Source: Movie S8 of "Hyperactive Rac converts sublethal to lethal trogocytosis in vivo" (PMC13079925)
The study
The authors film living fly egg chambers, in which somatic follicle cells surround 16 interconnected germline cells (15 nurse cells and one oocyte). They ask how border cells, a few migratory follicle cells, interact with the germline, and what happens when border cells express a constitutively active Rac (Rac G12V).

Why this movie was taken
It is the control, without Rac G12V, for a matching movie of an egg chamber with Rac G12V in its border cells. The egg chamber is at stage 9 and expresses Ubi-GFP.NLS, a GFP carrying a nuclear localization sequence, which reports on the nuclear permeability barrier: it concentrates in nuclei while the barrier is intact. It is a single panel in inverted grayscale, so darker means more GFP. The caption lists no other marker. Each frame is a maximum projection of a z-stack, 5 min apart; the printed clock runs from 0 to 145 min. Scale bar 20 µm.

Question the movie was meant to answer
How is the GFP distributed between nuclei and cytoplasm, and does this change, in which cells and when, during filming?

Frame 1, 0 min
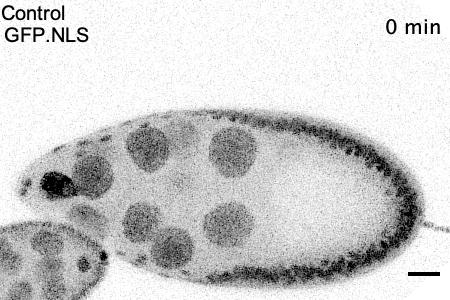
The egg chamber is a stage 9 germline cyst wrapped in a somatic epithelium. Nurse cells fill roughly its anterior two-thirds and supply the oocyte behind them through ring canals. Most follicle cells have gathered into a tall layer over the oocyte, but its front edge still lies over the most posterior nurse cells; ahead of it, a thin, stretched sheet with scattered nuclei covers the other nurse cells. Border cells normally leave the anterior epithelium and squeeze between nurse cells toward the oocyte, using Rac-driven protrusions. Here Rac is unaltered, so the movie tests whether germline nuclei stay sealed as a normal cluster passes.

Importins carry GFP.NLS into nuclei, and an intact envelope with working pores keeps it there; a rupture would spill it into the cytoplasm within minutes. At the start, that barrier appears intact in the nurse cells: their large, polyploid nuclei are rounded, sharply bounded and clearly richer in GFP than the surrounding cytoplasm. Fainter nuclei probably lie partly outside the imaged depth. The oocyte's cytoplasm is pale, and its nucleus is not clearly identifiable. The border cells form a compact, strongly GFP-positive cluster that has already detached, about 10 µm behind the follicle cells left at the anterior tip and against the first nurse cell nucleus, so most of their route lies ahead. Their nuclei are too crowded in projection to judge individually.

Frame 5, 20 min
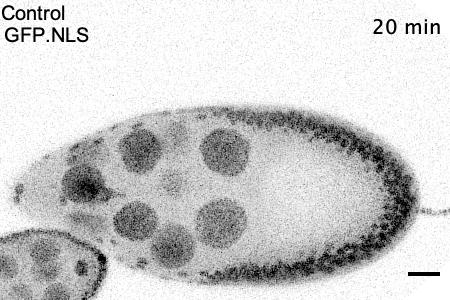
The border cell cluster is now migrating between the nurse cells, advancing roughly 25 µm toward the oocyte in 20 min, about 1.3 µm/min once chamber drift is allowed for. By 15 min it overlaps the first nurse cell nucleus, and by 20 min a tapered process points posteriorly from it. This is probably a leading protrusion made by Rac-driven actin assembly and visible through the cells' GFP, although a displaced border cell nucleus could add to it.

The nurse cell nucleus beside the cluster looks drawn out toward it at 5–10 min, then rounded again by 20 min. A paler border cell with a rimmed outline lies against that edge from the start, so overlap in the projection explains the drawn-out shape better than deformation, and it also explains the dark patch now within the nuclear outline. The nucleus keeps nearly the same contrast of about threefold, and the surrounding cytoplasm gains hardly any GFP. The other nurse cell nuclei likewise keep their contrast, so no germline nucleus visibly leaks as the normal cluster passes.

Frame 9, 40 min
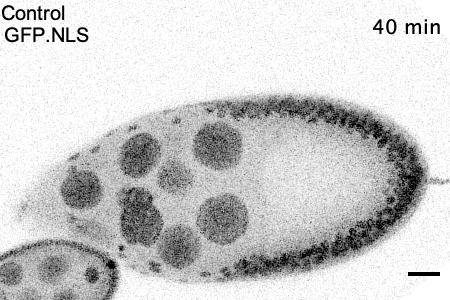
The border cells have squeezed past the first nurse cell nucleus and reached the next one, still as one cohesive cluster. They slow on the way. Relative to the nurse cell nuclei, they cover roughly 17 µm by 30 min, when they already touch the second nucleus in outline, then roughly 10 µm over the next 10 min as they press up beside it. The tapered posterior process is no longer distinct by 40 min, and the cluster looks rounder. The slowing, to about 1 µm/min, probably reflects a tight passage or fewer forward protrusions, though movement in depth would be lost in projection.

The cluster's own GFP signal is about a third weaker at 30 min than at the start. A move in depth or less stacking of its nuclei could explain this; a leak inside border cells cannot be judged, because their nuclei are not resolved.

The first nurse cell nucleus answers the main question for this encounter: once the cluster leaves, it is round, evenly GFP-filled and sharply bounded, with no GFP gain around it. The dark patch left with the cluster, confirming overlap. The second nucleus merges with the cluster in outline, so any indentation is uncertain, but it also stays GFP-rich. Any deformation therefore occurs without detectable leakage.

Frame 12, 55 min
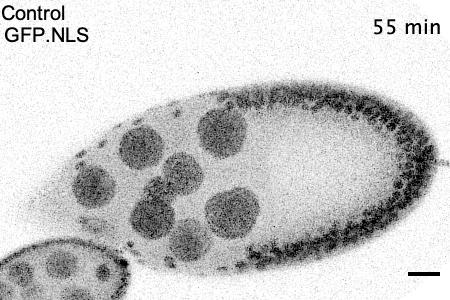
The border cells are working their way around the second nurse cell nucleus and into the gap between it and the more central one. Relative to the nurse cell nuclei, the cluster advances roughly 8 µm in 15 min, about 0.5 µm/min and less than half its initial pace. It now touches the outlines of both nuclei without breaking apart. Probably the cells are wedging between nurse cell membranes, with the bulky nuclei narrowing the passage. In other work, border cells also slide fast at first, then slow from about midway as the cluster rotates in place (PMC10335704), so the slowing need not come from an obstacle.

The second nucleus becomes distinct again as the cluster slides along it. By 55 min it is round, sharply bounded and GFP-rich, so it shows no lasting indentation and no detectable leak into the surrounding cytoplasm.

The central nucleus gains GFP signal and apparent size, while the nucleus beside the lateral epithelium dims only slightly. These unequal changes, together with the nuclei shifting unequally, suggest the egg chamber is rolling through the imaged depth rather than changing nuclear import. The cytoplasm around the dimming nucleus does not gain GFP, which argues against rupture.

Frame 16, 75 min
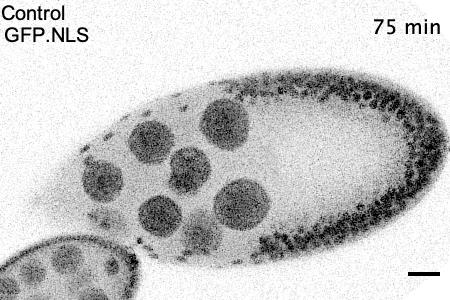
The border cells have left the second nurse cell nucleus and moved onto the central one, the next obstacle on their way to the oocyte. Relative to the nuclei they advance roughly 10 µm in 20 min, about 0.5 µm/min, so the slower pace continues. The cluster draws out between the two nuclei around 60 min, then separates from the second and by 75 min lies largely within the central nucleus's outline. Probably the cells pull themselves forward on nurse cell membranes, a migration that in other work depends on E-cadherin in the nurse cells (cited in PMC10112906), and are passing above or below this nucleus.

The notch where the two outlines meet could be an indentation, but the projection cannot separate that from overlap. The central nucleus stays GFP-rich and the cytoplasm beside it does not gain GFP, while the second nucleus remains round and sharp after the cluster leaves. The nuclear barrier therefore appears intact in both. The nucleus near the lateral epithelium turns tapered and less regular in outline, but its core GFP holds steady and the cytoplasm around it does not clearly gain GFP. This still favours movement partly out of the imaged depth over rupture.

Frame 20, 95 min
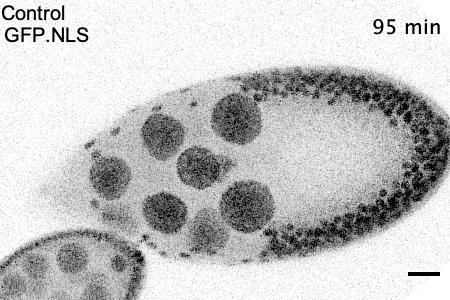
The border cells have crossed the central nurse cell nucleus and are emerging on its oocyte-facing side, heading between the two large posterior nurse cell nuclei. Relative to the nuclei they move roughly 20 µm in 20 min, about 1 µm/min, so they have sped up again to nearly their early pace, although their position is uncertain while they are hidden. At 80 and 85 min the cluster lies almost wholly within a round nuclear outline, as expected if it passes above or below. It reappears at the posterior edge at 90 min and by 95 min extends a tapered process toward the oocyte, probably a Rac-driven leading protrusion.

The notch seen at 75 min disappears as the cluster moves on, so overlap explains it better than lasting indentation. A nuclear herniation could mimic the new projection, but its steady passage across the nucleus and the small dark spots at 90 min fit border cells. The central nucleus stays GFP-rich and sharply bounded where uncovered, and the adjacent cytoplasm gains no detectable GFP, so again no rupture is evident.

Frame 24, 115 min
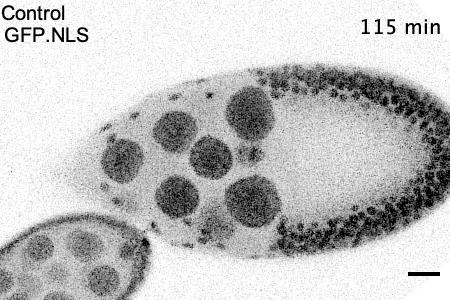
The border cells have cleared the central nurse cell nucleus and moved into the gap between the two large posterior nuclei, close to the oocyte's anterior border. Their tapered front is longest at 100 min; the body of the cluster then emerges, separates from the nucleus by 115 min and looks compact. Relative to the nuclei, it advances roughly 12 µm in 20 min, about 0.6 µm/min, so it has slowed again, probably from a tight passage or from approaching the oocyte. GFP-rich spots within the cluster are probably individual border cell nuclei retaining their reporter.

The central nucleus is now uncovered, round, sharply bounded and GFP-rich, with no GFP gain around it, which confirms overlap and argues against herniation or rupture. The posterior nuclei beside the cluster also stay sealed; slight elongation of one could reflect contact or chamber rolling. Another nurse cell nucleus, away from the cluster, changes from tapered to rounder, so modest shape changes need no border cell contact. The nucleus beside the lateral epithelium dims by about a tenth, but the cytoplasm around it does not jump in GFP, so it is probably leaving the imaged depth.

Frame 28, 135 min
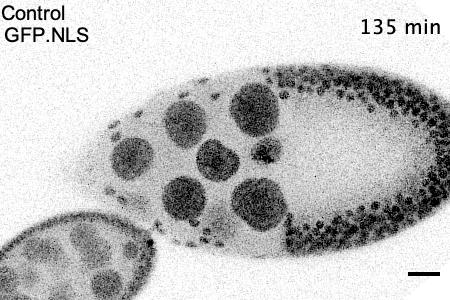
The border cells have reached, or nearly reached, the oocyte's anterior border. They advance steadily but slowly, roughly 7 µm relative to the nurse cell nuclei in 20 min, about 0.35 µm/min. They brush one posterior nucleus in outline from 120 to 130 min, then separate from it and look compact by 135 min. The slowing probably reflects arrival, as nearby germline membrane leaves less room to advance. The GFP gain within the cluster could be nuclei stacking or moving into better view.

The central nucleus flattens on one side at about 125 min and is shallowly notched there, by about 2 µm, from 130 min. The border cells are already several micrometres away, and the notch faces a posterior nurse cell nucleus rather than the cluster. Cytoskeletal or neighbouring-cell forces, or chamber rolling, could explain this without current border cell contact. It stays sharply bounded and GFP-rich, with no gain in the cytoplasm, so deformation again occurs without detectable rupture. The spot now touching another nurse cell nucleus was already separate at 115 min, so it is probably an overlapping follicle cell nucleus rather than a herniation.

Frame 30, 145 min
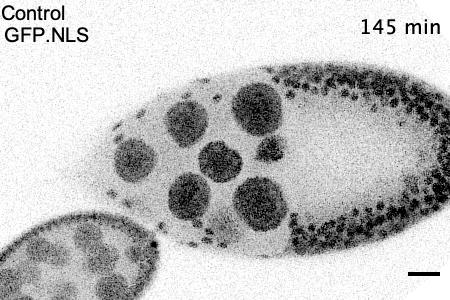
The border cells have almost stopped at the oocyte's anterior border. Their cluster moves about 2 µm relative to the nearby nurse cell nuclei in 10 min, about 0.2 µm/min, with at most about 1 µm of that in the last 5 min. This supports arrival as the reason for the earlier slowing, although a brief pause remains possible. The cluster looks more compact and angular by 145 min and touches the outline of one posterior nucleus again, probably as its cells rearrange or settle against the germline membranes.

The central nurse cell nucleus keeps its notch with the border cells still several micrometres away, so ongoing contact is not needed to maintain it. Local cytoskeletal force or a lasting effect of their passage could explain it. Its edge stays sharp and its GFP high, with no cytoplasmic gain.

Throughout the 145 min, the nurse cell nuclei that stay in view retain their GFP. Normal border cells therefore cross the germline without detectable rupture, though small leaks resealed between 5-min samples could be missed.

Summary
Over 145 min, a normal border cell cluster crosses the germline while the nurse cells keep their nuclei sealed. GFP.NLS reports this balance: importins concentrate it in nuclei, and a rupture would release it into the cytoplasm. The cluster, already detached, moves off at about 1.3 µm/min in the first 20 min, probably by Rac-driven protrusion. It squeezes beside the second nurse cell nucleus by 40 min, slows to about 0.5 µm/min between nuclei, and overlaps the central nucleus at 75 min. It emerges by 95 min, enters the gap between the posterior nuclei by 115 min, and nearly stops at the oocyte border by 135–145 min. That is roughly 110 µm in total. The cells stay together, and their uneven speed probably reflects tight passages, then arrival; a fast early and slower late phase is also known from other work (PMC10335704). Apparent dents during passage mostly vanish once the cluster leaves, so overlap explains most of them. The central nucleus, however, flattens at about 125 min and is notched from 130 min without leaking.

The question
GFP stays concentrated in nurse cell nuclei and low in their cytoplasm, and no nurse cell visibly redistributes it. The well-imaged nuclei start at about 2.5–3 times their cytoplasm and end at about 3–3.7 times. The most useful comparisons are 40 min (first nucleus after passage), 75 min (second nucleus) and 115 min (central nucleus): each is sharp and GFP-rich once uncovered. By 145 min, even the notched central nucleus retains its reporter. In the matching Rac G12V movie, the same ratio in a posterior nucleus falls from about 2.1 to 1.2 within 10 min while the cytoplasm gains about a quarter, so a comparable loss would have shown here. One nucleus near the lateral epithelium loses about a quarter of its signal, mostly after 100 min and with no matching jump in its cytoplasm, probably by leaving the imaged depth. The movie answers clearly for sustained rupture in the well-imaged nurse cells, but only partly for the rest: brief leaks, out-of-depth nuclei, the oocyte nucleus and individual border cell nuclei cannot be judged. As one control chamber, it cannot by itself show what Rac G12V does.

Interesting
1. The central nucleus stays notched, by about 2 µm, after the border cells move several micrometres away. The notch faces a posterior nurse cell nucleus rather than the cluster. Cytoskeletal force, a neighbouring cell or lasting mechanical change could hold it. The shape is fairly certain, its cause is not. Lamin, actin and membrane markers in unprojected stacks, with and without border cell migration, would test this.

2. The anterior edge of the tall follicular epithelium shifts about 20–35 µm posteriorly relative to the posterior nurse cell nuclei, nearing the oocyte border as the border cells arrive. In other work these stage 9 movements happen together (PMC10112906). I am confident in the shift, less in its size because the chamber rolls. Slowing border cells alone would test whether the two are coupled.

3. Nurse cell nuclei gain unequal contrast against their cytoplasm between 0 and 145 min: about 40% in the two posterior nuclei and the second nucleus, little more than 10% in two others, and a loss in the lateral one. Display scaling alone would not act so unequally, so rolling through depth, or a local rise in import or expression, is likelier; confidence in the cause is low. Ratios from calibrated raw stacks and photobleaching recovery would test it.

